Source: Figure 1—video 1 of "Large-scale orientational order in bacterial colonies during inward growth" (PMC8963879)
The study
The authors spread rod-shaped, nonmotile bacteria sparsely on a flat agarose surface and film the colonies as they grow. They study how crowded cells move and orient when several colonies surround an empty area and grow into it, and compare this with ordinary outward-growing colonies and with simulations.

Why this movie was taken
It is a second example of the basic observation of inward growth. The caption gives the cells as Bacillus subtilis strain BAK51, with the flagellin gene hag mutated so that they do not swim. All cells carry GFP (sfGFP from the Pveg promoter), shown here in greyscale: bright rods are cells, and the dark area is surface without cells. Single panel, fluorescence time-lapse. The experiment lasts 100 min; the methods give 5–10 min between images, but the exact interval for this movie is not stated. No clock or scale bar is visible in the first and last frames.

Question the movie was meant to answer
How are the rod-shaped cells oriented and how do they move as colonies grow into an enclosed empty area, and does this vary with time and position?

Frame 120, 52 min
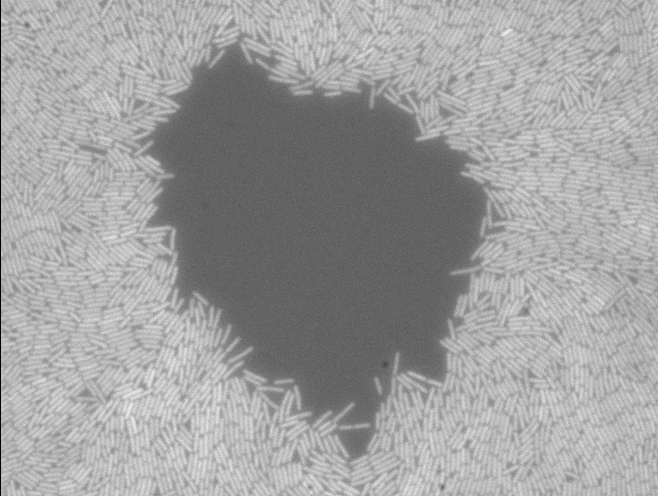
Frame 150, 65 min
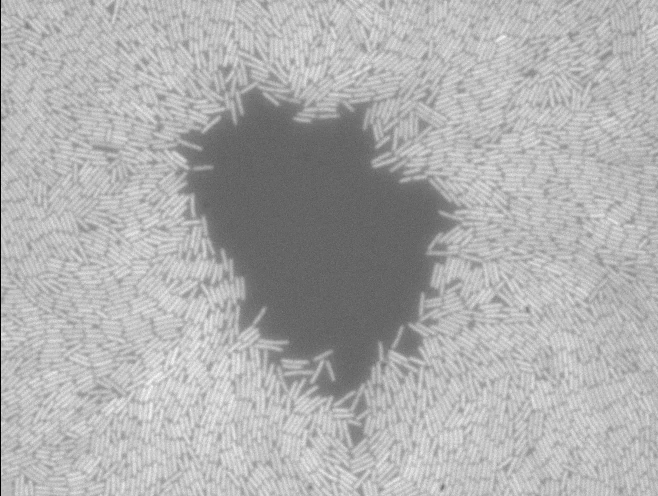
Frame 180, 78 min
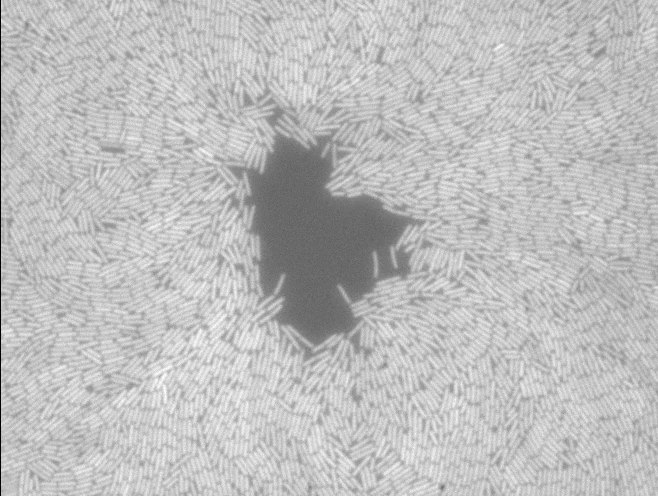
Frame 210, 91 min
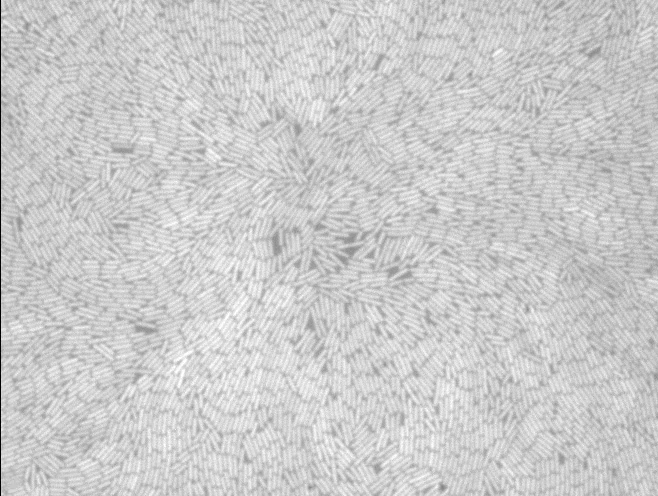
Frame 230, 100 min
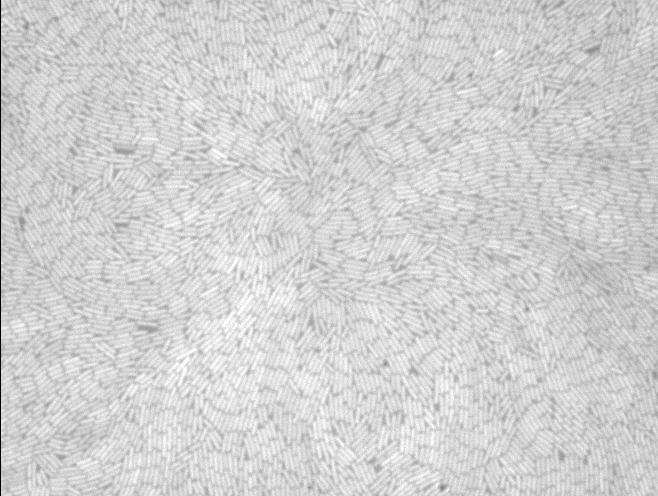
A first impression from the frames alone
Closure leaves an elongated seam with two half-turn orientation defects instead of one aster. Seen: the left front stays a steep column several rods deep while it advances. It is packed in almost unrotated against inward-pointing rods from the right lobes, leaving a seam about six cell lengths long with rods fanning around each end (earlier local-texture reading). Known: inward alignment around a closed site carries one full turn of orientation, and in a nematic layer this commonly splits into two half-turn defects. Inference: the seam records the slit-like shape of the last gap and the edge-parallel boundary rods, so final gap geometry may set where the defects lie.

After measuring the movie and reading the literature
Closing colony hole leaves two half-turn points
In each of two films, one per bacterial species, rods filling a hole at first met around two separate half-turn points rather than one star centre; the last gap's long axis did not predict where the points lay, and in one film they later drew together.

Two explanations failed and come first. The first reader thought the last gap's shape places the defects. In 2 of 2 films it does not: the last resolved gap is almost perpendicular to the pair here, and about 45° off in E. coli. The gap 13 min before closure does match here within 10°, so earlier shape remains possible. My own first idea, that the fronts carry the half-turns in, also failed. In E. coli, where material can be followed well, 0 of 2 half-turns stayed with their material before closure. In B. subtilis the only two clear material tracks disagree with the defect steps.

What is seen is simpler. Rods far from a closing hole point toward it, which obliges the layer to make one full turn. The paper calls this a +1 aster. In the three images after this hole closes, the turn is held by two half-turn points 119 ± 3 px apart, about six rod lengths by eye. Artificial rods with one true centre give a false pair of only 17-34 px, so the method did not create this. The E. coli film, the one other movie that shows closure with rods resolved, also has a pair, 45-57 px apart soon after closure. That makes 2 of 2 closures, one per species.

The reader's picture needs correcting. The upper part of the left block rotates by 30-50°; only its lower middle stays upright. A weaker extra pair lies in the seam in 53 of 96 analysis repeats, and the outer points are not back to back. The winding is a clean +1 only at 140-190 px from the site.

'Instead of one aster' is too strong. The E. coli pair narrows unevenly to 24 px about 44 min after closure, where my method cannot tell it from one centre. The B. subtilis film stops about 9 min after closure, and at that age the E. coli pair was still wide.

The cause of the pair's distance and direction is untested. In E. coli the pair is only steadily present from about the last 5 min before closure, so I infer, without proof, that it is settled as the fronts meet. Chance colony defects are not excluded, since no random-site comparison was run.

The paper draws the field just before closure in what looks like this experiment and plots a non-radial centre, but I found no half-turn pair described. Half-turn pairs from enforced charge are known in cell layers and liquid crystals. This is a modest new case of known physics.

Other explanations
1. Last gap shape sets the pair (first reader): against in 2 of 2 films. B. subtilis last resolved gap is 88° from vertical, pair about 10°; E. coli about 45° apart. For: the frame-180 gap (19°) is within 10° and frame-190 gap (31°) within about 21° of the pair, and the upper seam half is a narrow lobe closed between 190 and 200. The gap between 200 and 210 is not imaged. About 0.1 as stated; earlier shape about 0.25. 
2. Half-turns carried in by fronts: 0 of 2 in E. coli, ambiguous to contrary in B. subtilis. For: a +1/2 near the left front in 5 of 5 images 170-210. About 0.15. 
3. Ordinary colony defects near the site by chance: other +1/2 points exist (4 plus, 1 minus in frame 230 at s = 12), and no random-site null was run. About 0.2. 
4. Smoothing splits a true +1: rejected here (119 against 17-34 px), not for the E. coli end state. About 0.03 here. 
5. Pair is transient and becomes an aster: 1 of 1 long film (E. coli); B. subtilis shows no contraction in 9 min but is too short. About 0.5 for this movie.

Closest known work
Nearest opened: PMC8963879 (source): same movie and E. coli film, +1 aster, tangential edge. Left as new: at rod resolution the core is two +1/2 points in 2 of 2 closures, and in 1 film the pair narrows over 44 min. 
PMC8767198 (opened): two +1/2 defects in a disc of spindle cells (citing Duclos et al.) and calculated positions in other shapes; same principle, fixed boundary, no closing hole. 
PMC6180060 (opened): E. coli colonies with ±1/2 pairs and tangential edge; outward growth only. 
PMC5789434 (abstract only): enforced charge above 1/2 decays into 1/2 defects placed by geometry; passive liquid crystal. 
PMC9653230 (abstract only): growing rods in channels, no closure.

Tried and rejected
Front-derived defects, my earlier favourite: 0 of 2 persisted in E. coli; B. subtilis tracking mostly ambiguous, the two clear tracks disagree with the defect steps. Last-gap axis: fails in 2 of 2. Single +1 split by smoothing: rejected by synthetic rods; those rods are random, not closing fronts. Held frames: only real images counted. Winding within 15 px of the gap was noisy (-0.5 to 1) and not used. In E. coli the box net was 0.9 on average at frame 285, not 1.0 in every setting. Not run: single-cell segmentation of the whole field, random-site null, 30 s imaging. Eight searches found no split aster at colony closure; open papers and title/abstract words only.

